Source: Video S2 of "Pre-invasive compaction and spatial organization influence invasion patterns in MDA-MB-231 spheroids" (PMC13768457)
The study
The authors grow spheroids of the human triple-negative breast cancer line MDA-MB-231, surround them with basement membrane extract, and follow cells and matrix by time-lapse z-stack imaging, to ask why reported behaviour in this assay varies so much.

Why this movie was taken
It is the full-length recording of a spheroid with a peripheral cellular aggregate, a region of loosely associated cells beside the main spheroid mass. 3,000 cells were spun into a round-bottom ultra-low attachment well and grown for 72 h; Invasion Matrix (basement membrane extract plus collagen) was then added under standard assay conditions. Single panel, phase contrast, 4x objective, stitched image; no fluorescent marker, so grey levels report no specific molecule. 46 frames, about 123 min apart, covering about 92 h. No clock or scale bar is visible in the frames seen.

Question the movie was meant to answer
How do the peripheral aggregate and the main spheroid change in shape and extent over time in the matrix, when, and where?

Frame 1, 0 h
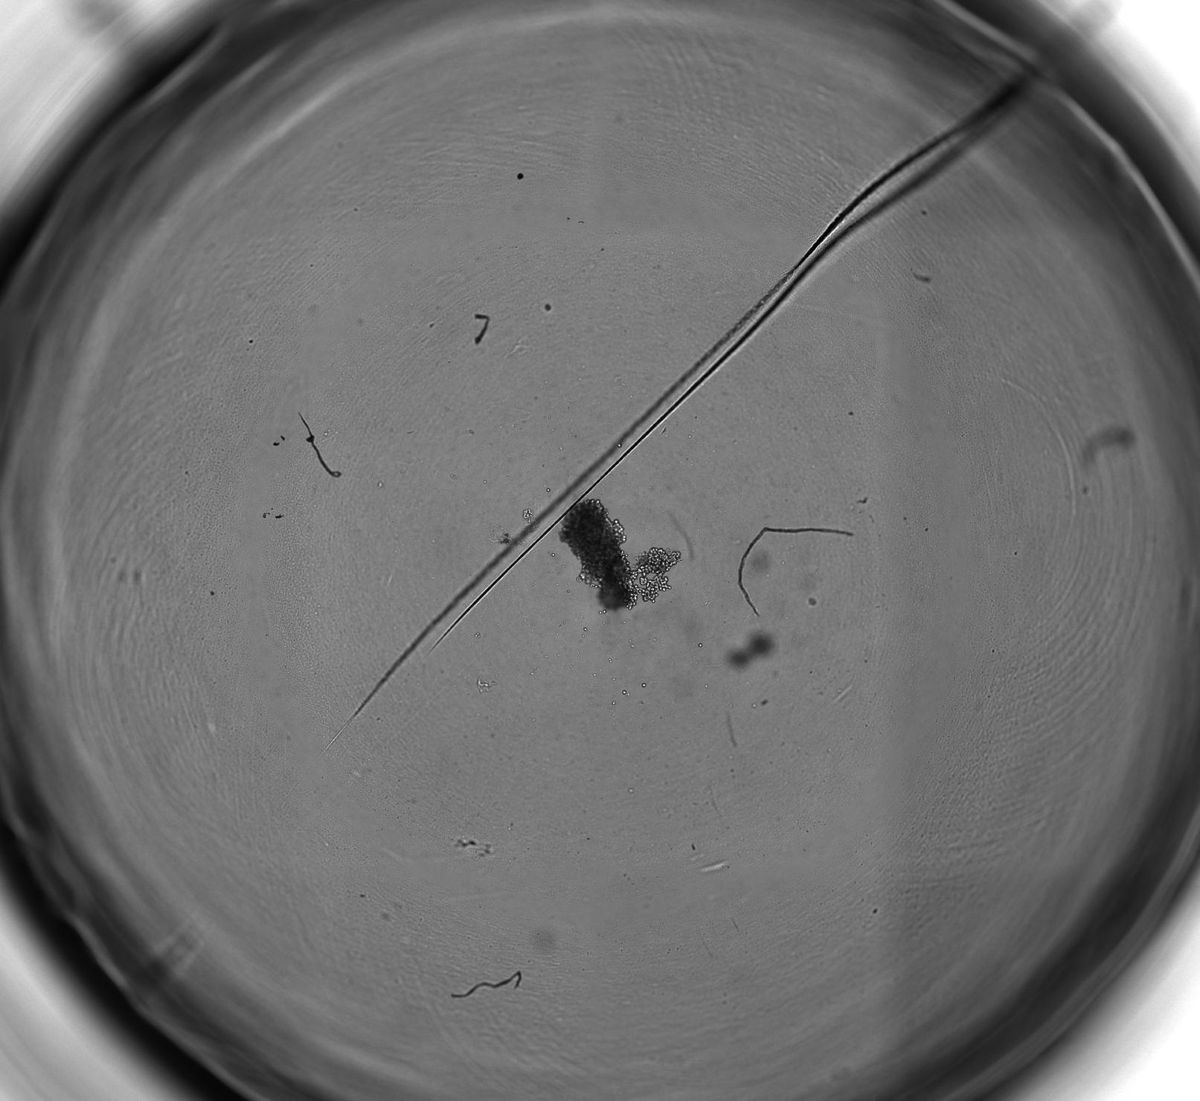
MDA-MB-231 cells are mesenchymal-like breast cancer cells that, in other work, make little E-cadherin. They therefore clump weakly, relying largely on integrins and the matrix they secrete, and often form loose, irregular aggregates rather than tight spheres. In collagen-containing gels they typically elongate, grip fibres through integrins, pull with actomyosin and clear a path with proteases such as MT1-MMP. The added matrix supplies both adhesive ligand and something to pull on, so cells could invade outward, draw together, or do both. The experiment asks how a loosely held group behaves compared with the denser mass beside it.

At this first time point, the cells have assembled into two unequal parts. The main spheroid is an elongated, opaque body, as expected of many stacked cell layers, with round cells studding its edge. Against one flank, near one end, lies the peripheral aggregate, thin and open enough to resolve individual rounded cells, which suggests weak cohesion. A few single cells and small clusters lie apart, probably never incorporated or shaken loose when matrix was added. No cell visibly extends a protrusion or invasive strand, so this is the pre-invasion baseline. The long line touching the spheroid's other end is probably a fibre or crease, but could locally guide cells.

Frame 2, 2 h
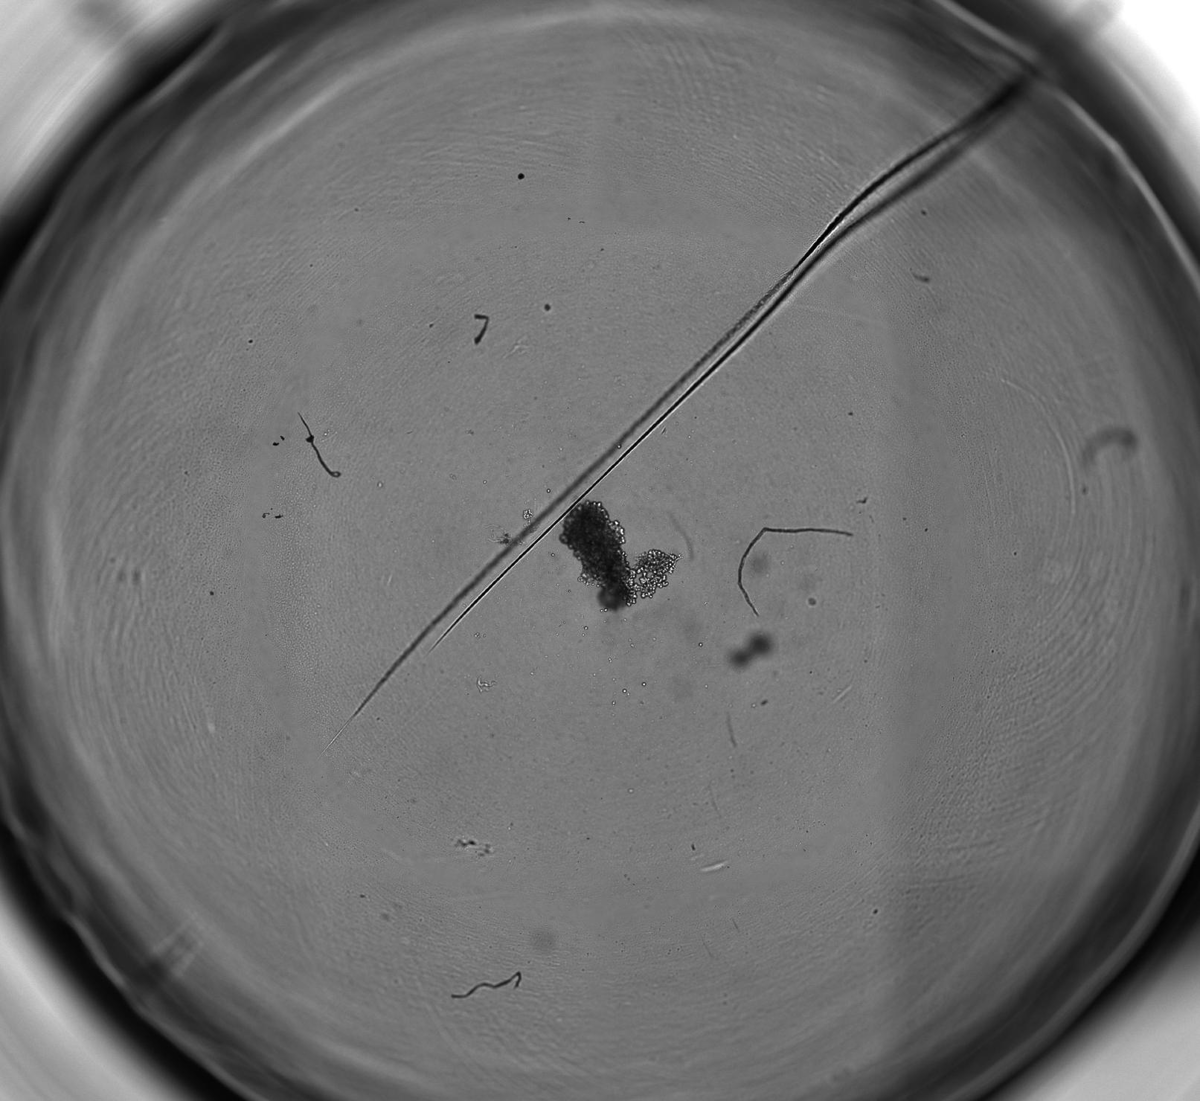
The peripheral aggregate is tightening before any strand forms, while the main spheroid keeps its elongated outline. The aggregate's projected area has fallen by roughly an eighth in 2 h, the open gaps among its rounded cells have narrowed, and its free flank has drawn in by a little more than a cell's width. Particles farther out in the matrix stay put, so drift of the whole field cannot explain this, although local gel settling or some cells stacking in depth might contribute.

The loosely held cells are probably forming new integrin and cell–cell contacts and pulling together by actomyosin tension, which would move an open group more readily than a packed one. At the aggregate's outermost tip, a few hair-like processes just reach into the matrix. They are too short to call invasion, but suggest that the tip cells have already begun to probe it. Nearby single cells stay rounded and almost in place, so exposure to matrix has not yet set them moving.

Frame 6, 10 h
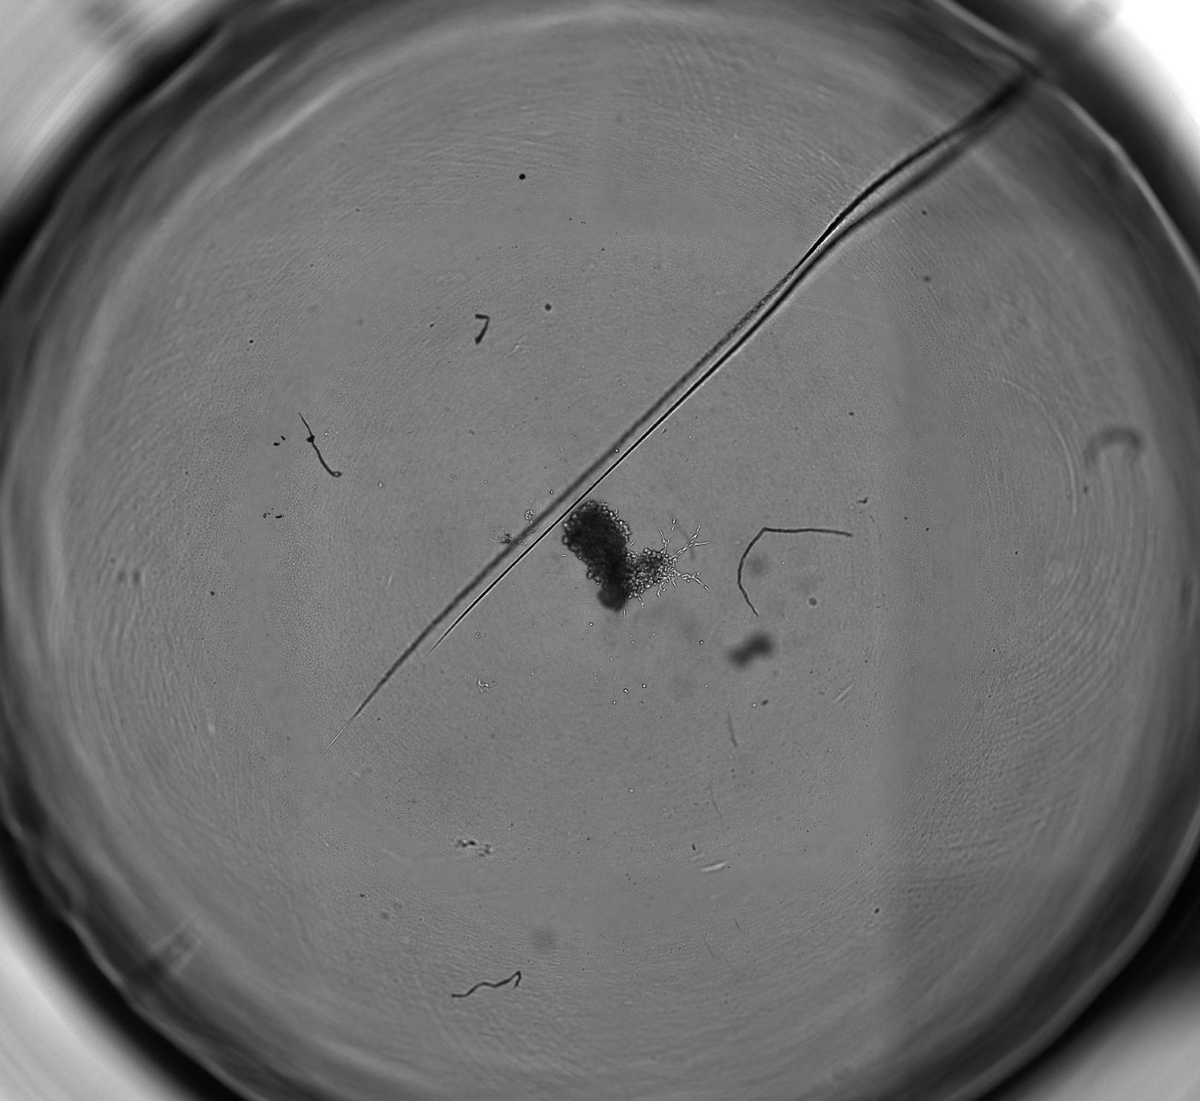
The peripheral aggregate has begun to invade, while the main spheroid has barely started. Cells on the aggregate's free side, facing away from the spheroid, extend processes that are clear by 4 h, form short chains by 6 h and branch by 10 h, reaching about seven cell widths beyond the old edge. The lag therefore lasted only 2–4 h. Cell bodies along the strands look elongated, consistent with mesenchymal invasion: probably actin-driven protrusion, integrin grip on collagen and local proteolysis, with followers using the leaders' tracks.

Tightening came first and continues alongside. The aggregate's inner gaps close by 4 h, and its flank next to the spheroid's near end has drawn in by three to four cell widths since 0 h. Particles and rounded cells lying close to the spheroid also creep toward it while distant ones stay still, so the mass is probably already pulling on its matrix. In fibrosarcoma spheroids, collagen is likewise reorganised in the first 7 h, before invasion (PMC4791242).

The main spheroid keeps its outline and rounded edge cells, with only an isolated fine process or two at the end beside the aggregate. Weaker cohesion or better matrix access may explain why the aggregate leads. Most isolated cells nearby stay round, so contact with matrix alone has rarely triggered spreading.

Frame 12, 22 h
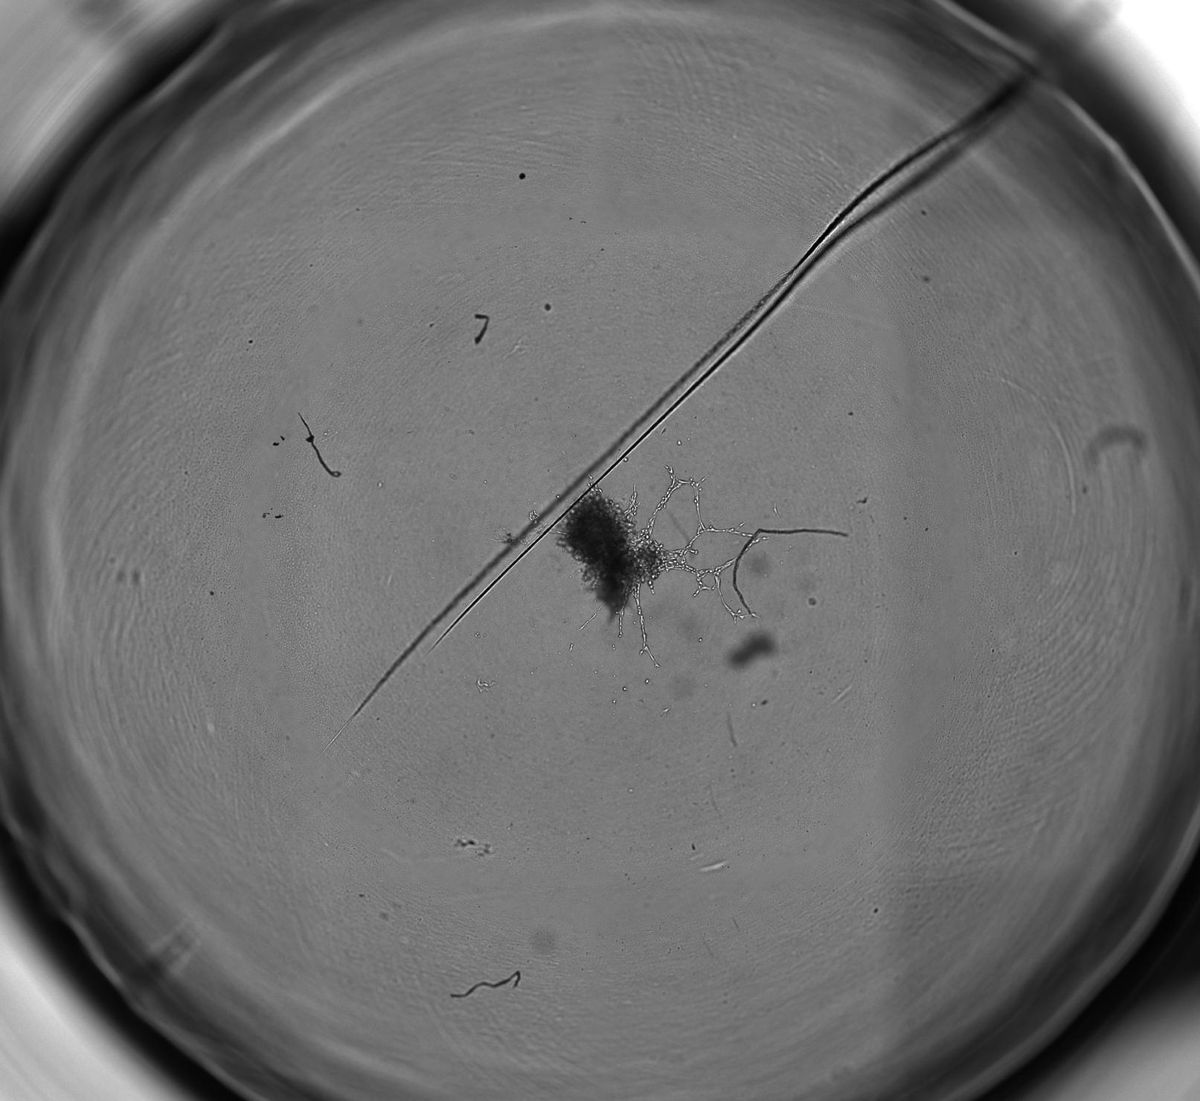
The aggregate's invasion has become a connected network, and the main spheroid has now joined in. Strands on the aggregate's free side reach about three times as far beyond its old edge as at 10 h, and several meet to enclose open meshes of matrix. Cells probably follow one another along fibres they have aligned and tracks they have opened, joining where strands meet. MDA-MB-231 cells typically take over a day to double, so migration probably contributes more than division.

The aggregate's core is smaller and denser, consistent with both inward tension and loss of cells into strands. The curved fibre shifts by about one and a half cell widths toward the aggregate, mostly from 16 h on as the leading cells come up to it, while distant debris stays put. That timing points to traction by those cells.

From about 12 h, separate strands leave the main spheroid's end beside the aggregate and single spikes leave its flank; from 16–18 h its whole edge becomes fringed. The spheroid therefore can invade, but started roughly 8 h after the aggregate. Many isolated cells still look round, yet a few elongated single cells now lie ahead of the new strands, either detached from them or spreading on their own.

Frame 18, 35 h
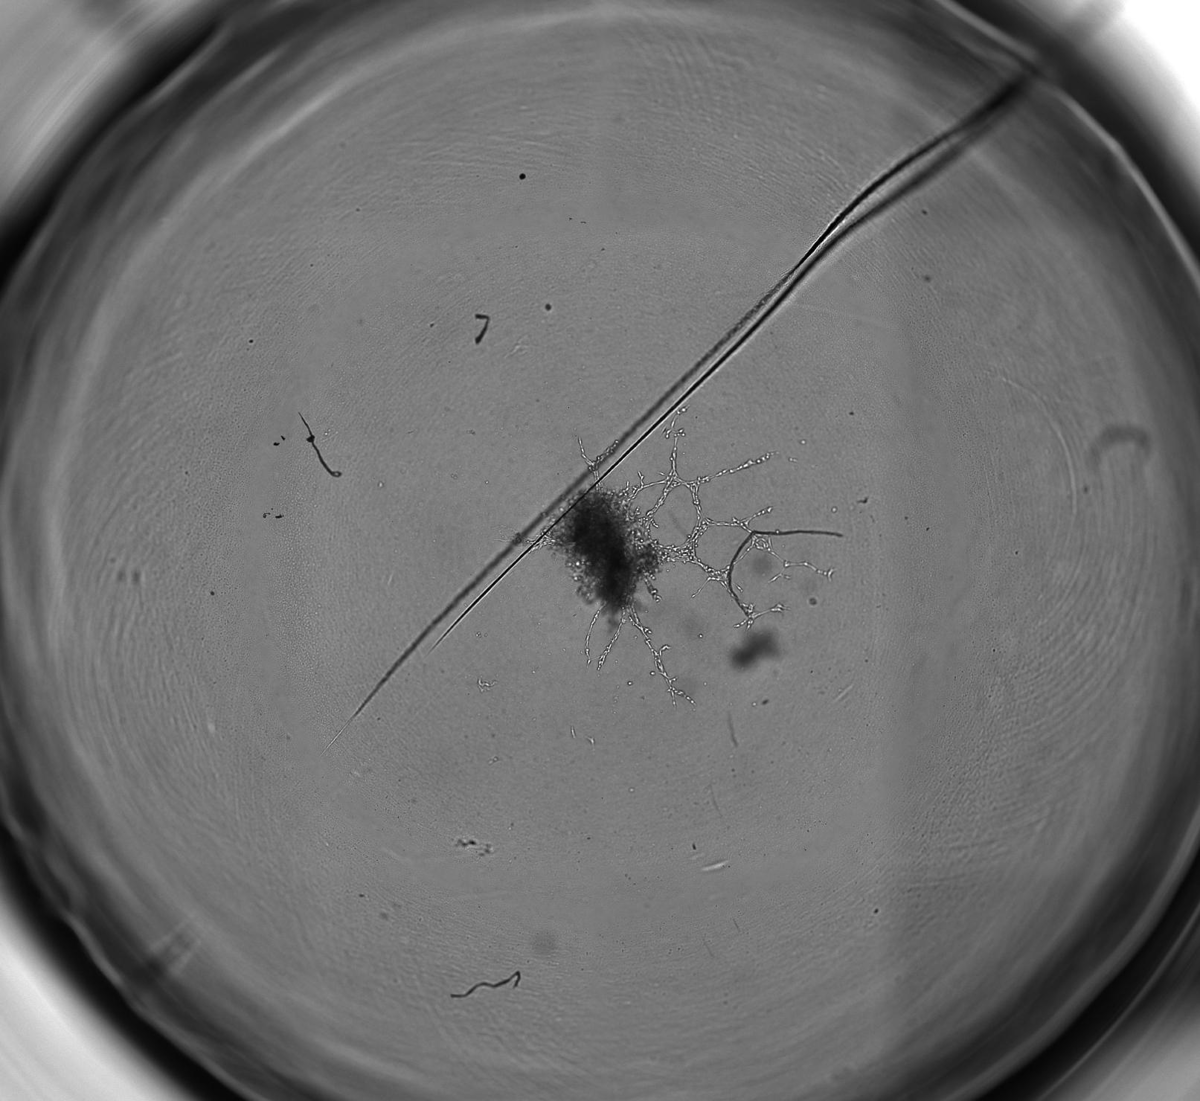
Invasion is now spreading outward from several sides of the cell mass, with the aggregate's network still leading. Its main meshes persist while new branches grow from the junctions and leading ends, so the cells seem to reuse established tracks as they open fresh matrix. The furthest cells have passed the curved fibre, extending the network's reach by well over half. Beyond the fibre, cells in the leading chain spread apart into beads but stay linked by thin processes, so the leaders pull ahead without clearly breaking contact. Separately, a few elongated single cells lie ahead of the strands at the spheroid's end near the aggregate, so some cells may travel alone.

Cells gather at the fibre's bend and free end, and the fibre has moved further toward the spheroid, about two and a half cell widths in all. This strengthens the evidence for traction, and the fibre may also serve as a foothold.

The main spheroid's fringe has thickened, with strands leaving both ends and others crossing the long line, which therefore is not a complete barrier. The aggregate's core has shrunk to a dense lump lying against the spheroid's flank, probably through contraction and cell export, but can still be told apart from it.

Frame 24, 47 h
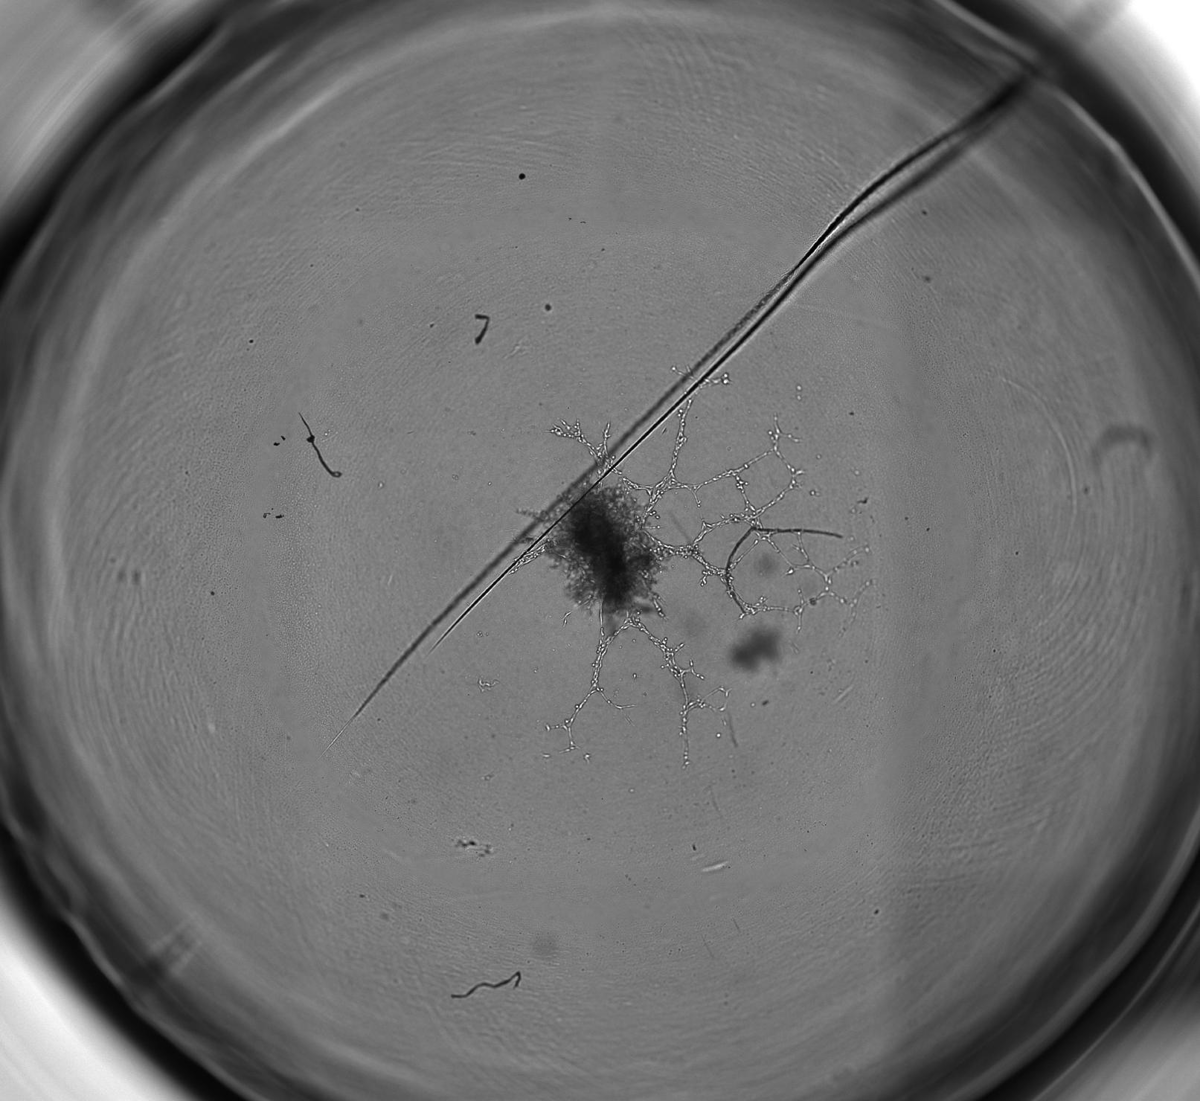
The network beyond the curved fibre is branching and closing into meshes, while strands from other sides of the cell mass are catching up. From 37 h a branch from the fibre's free end meets the chain growing from its bend, and by 47 h further links enclose small meshes, so separate leaders readily join when they meet. Scattered single cells lie ahead of the newest branches and some may be detaching, although strands out of focus could still link them.

The aggregate's outermost front gains only about a sixth in reach, a smaller advance than before, as cells fill in meshes behind it. The two strand groups at the spheroid's end near the aggregate lengthen and branch, one more than doubling its reach. Cells also spread on both sides of the long line, some as sharp strands and some as a blurred process at another depth.

The spheroid's fringe is broader around a persistent opaque core; the whole dark mass now covers about 60% more area than at the start. The aggregate's dense lump can still be picked out within that fringe. Migration, and probably division by now, could supply these cells. Single elongated cells seen ahead of one strand group at 35–39 h show that cells not visibly joined to the mass also move.

